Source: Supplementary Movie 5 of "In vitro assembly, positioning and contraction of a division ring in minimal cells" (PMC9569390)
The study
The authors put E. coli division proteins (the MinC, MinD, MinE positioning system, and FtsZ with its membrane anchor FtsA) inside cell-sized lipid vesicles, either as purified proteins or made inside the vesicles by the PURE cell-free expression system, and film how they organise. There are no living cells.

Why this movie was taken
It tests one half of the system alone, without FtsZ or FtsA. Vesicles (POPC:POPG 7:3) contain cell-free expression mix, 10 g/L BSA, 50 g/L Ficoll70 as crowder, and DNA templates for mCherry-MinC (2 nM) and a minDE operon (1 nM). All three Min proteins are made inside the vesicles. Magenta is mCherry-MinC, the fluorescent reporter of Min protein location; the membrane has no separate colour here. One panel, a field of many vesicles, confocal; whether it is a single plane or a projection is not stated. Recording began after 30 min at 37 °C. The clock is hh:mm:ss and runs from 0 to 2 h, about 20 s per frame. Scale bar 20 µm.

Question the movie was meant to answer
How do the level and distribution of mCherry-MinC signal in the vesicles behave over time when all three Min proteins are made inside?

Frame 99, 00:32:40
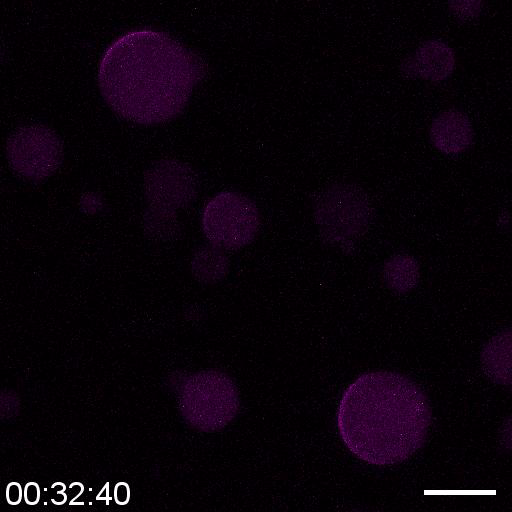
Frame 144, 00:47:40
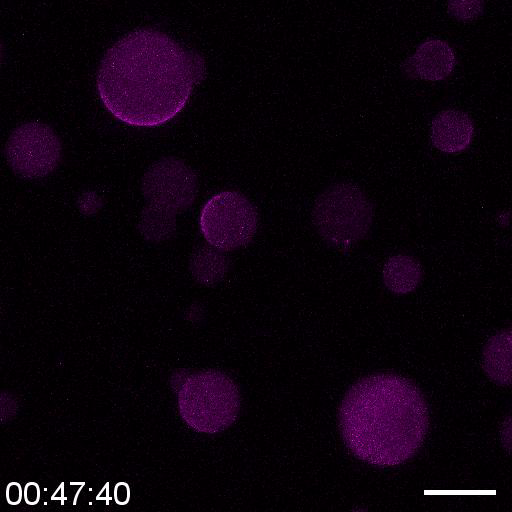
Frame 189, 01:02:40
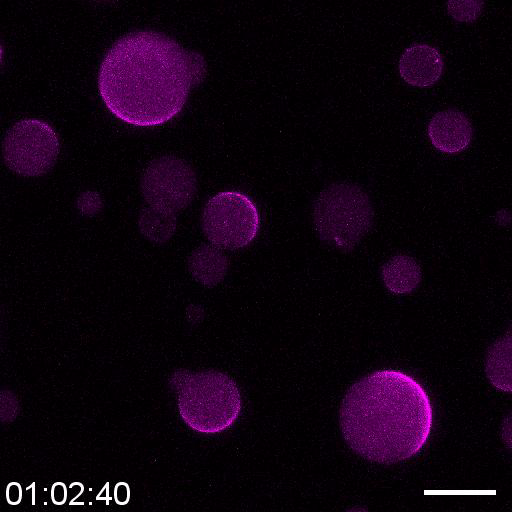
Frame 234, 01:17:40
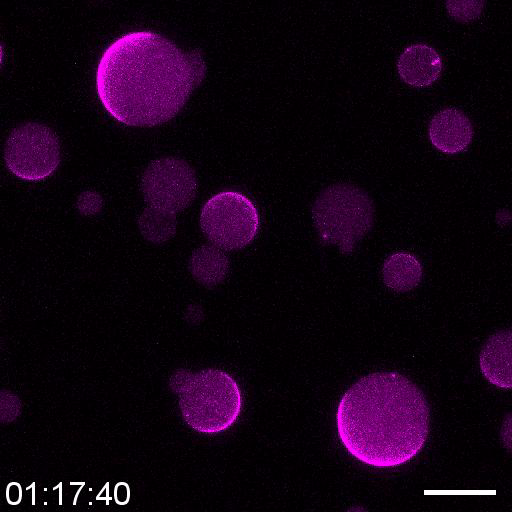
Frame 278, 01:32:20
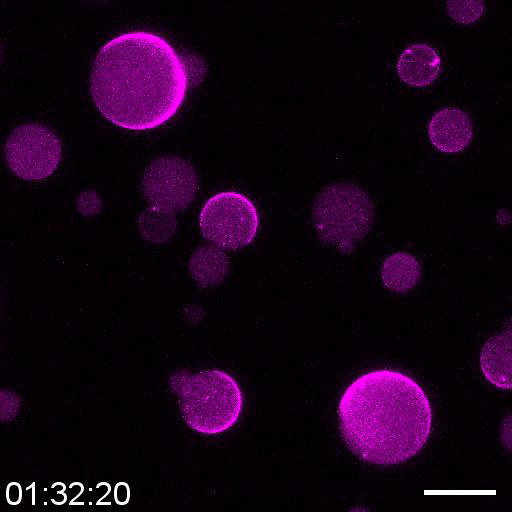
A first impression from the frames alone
One oscillator passes through alternation, circling with reversals, then pauses, with a lengthening cycle. Seen: MinC first switches sides about every 50 s, often runs round the rim from about an hour onward with a cycle of about 60-100 s, and pauses late. Its amount rises throughout. Known: Min pattern mode depends on MinD and MinE levels and their ratio. Inference: continued synthesis carries each vesicle along a path through the Min phase diagram, so one vesicle samples several modes without mixing new samples. ATP depletion or a rising MinC load could also slow the cycle.

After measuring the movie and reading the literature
Min waves alternate, then circle, then pause
In the two largest vesicles that make their own Min proteins, the wave goes from side-to-side to circling and then to brief two-capped pauses; the authors already plot this sequence for the same vesicles, and what remains new is a broad slowing, real reversals and, in one vesicle, restarts, while the earliest cycle is too fast for 20 s frames to time safely.

What cannot be settled comes first. Frames are 20 s apart, so cycles shorter than 40 s cannot be read, and no movie measures MinD, MinE or ATP.

Both large vesicles (2 of 2) show the sequence. MinC begins to pattern around frames 73-80 and swaps sides with an apparent period of 41-60 s. From about frame 190 it mostly circles the rim and reverses direction several times. Late on it stops for about 3-4 minutes as two opposite caps.

Three corrections follow. First, the slowing is a broad trend. Vesicle A at face value shortens from 55 to 47 s early and ends at 72 s after reaching about 100 s; vesicle B dips from 109 to 75 s midway. Second, the pauses reverse in one vesicle, A; B's record ends too soon. A's first pause fails a strict frame-to-frame test that its second pause passes. Third, in A the apparent frequency climbs to the sampling limit and the direction flips there, as slowing, undersampled circling would look. That fit is modest and no rival model was fitted. B and both Movie 4 vesicles begin near-symmetric, so true alternation does occur.

Other movies bear on cause. In Movie 4, MinD and MinE are made inside while MinC is supplied purified; 2 of 2 large vesicles go from alternation to circling and slow from 45-49 s to 116-141 s, so rising MinC is not needed. In Movie 7 the one vesicle timed slows and two others freeze. In Movie 1, with purified proteins, the one clean wave holds 72-77 s for 20 minutes; that control is a single vesicle. Across expression movies, 5 of 5 timed large vesicles slow broadly. This favours changing MinD and MinE, but energy decline is not excluded. MinC level at arrest or slowing differs about fourfold between vesicles, so MinC brightness is not a usable coordinate, and a path through a phase diagram is inference.

The main finding is in the source paper: Supplementary Fig. 6b plots these vesicles and labels A no pattern, pole-to-pole, travelling, static, and the notes and text give the order and the MinDE explanation. Godino et al. reported reversing circling waves, halted oscillations and a falling frequency in liposomes. Left as new are the measured slowing here, restarts in one vesicle, and a caution about reading the early 'pole-to-pole' label at this frame rate.

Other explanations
1) Falling ATP or ageing of the expression mix: about 20% as main cause. For: confounded with synthesis time; Godino et al. suspect ATP decline for late transitions on flat bilayers. Against: A restarts at 72 s after its pauses, and vesicles in one field arrest or slow an hour or more apart. Not excluded.

2) Rising MinC load: about 5%. Against: both Movie 4 vesicles slow more, with purified MinC.

3) Built-in relaxation of a newly formed wave: about 10% for the slowing, more for the first mode change. For: in purified-protein droplets and noise-free simulation, pulsing turns to pole-to-pole and then travelling waves. Against: does not obviously give an hour of slowing.

4) Sampling artefact for the early alternation: about 55% that part of A's early record is undersampled circling. For: handedness flips where frequency meets Nyquist. Against: modest fit, no rival model fitted; B starts near-symmetric (axis ratio 0.04), and both Movie 4 vesicles begin as standing oscillations (0.04, 0.05) and slow without crossing Nyquist.

5) Stroboscopic freezing for the pauses: under 5%. The caps last about 3-4 min and A and B pause at different times.

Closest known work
Nearest: PMC9569390, the source (opened): same vesicles, same mode order, same explanation. Left as new: measured slowing, reversals in these vesicles, restart in one, sampling caution.

PMC6823393 Godino 2019 (opened): MinDE made in liposomes; mode switching, halted oscillations, circling that changes direction, and one pulsing liposome whose frequency falls. Differs: mainly pulsing; no alternation-circling-pause sequence in one vesicle in the passages read. This removes most of the novelty of the reversals and halts.

PMC6667215 eLife 2019 (opened): pulsing to pole-to-pole to travelling in droplets and simulation; pole-to-pole lies near a stationary boundary in the model. Differs: purified protein, no late arrest in the passages read.

PMC9177070 Sci Adv 2022 (opened): MinD/MinE balance selects standing (54 s) or travelling (93 s) waves; MinE expression used to test hysteresis. Differs: droplets, MinE only expressed.

Abstract only, not opened: PMC12263437 (in vivo MinD/MinE diagram), PMC13116265 (size scaling).

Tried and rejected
Shared acquisition or focus fault for the pauses: rejected, A and B pause at different times. Duplicate frames: none. Common MinC threshold for arrest: not supported. Rising MinC as a necessary cause: rejected by Movie 4. Aliasing for B's later reversals: rejected. Vesicle size as the sole rule: not supported, since E (like D about 8 µm) slows far later than C and D. Discarded measurements: three-frame correlation 'pauses' at A 261-268 and B 273-282, which come from cycles near 60 s; first Movie 1 tracks, which missed their vesicles, and two redone tracks with poor fits; D's late track, which slipped to a neighbour. Movie 7's magenta kymographs may include FtsZ signal, so its periods are less secure.

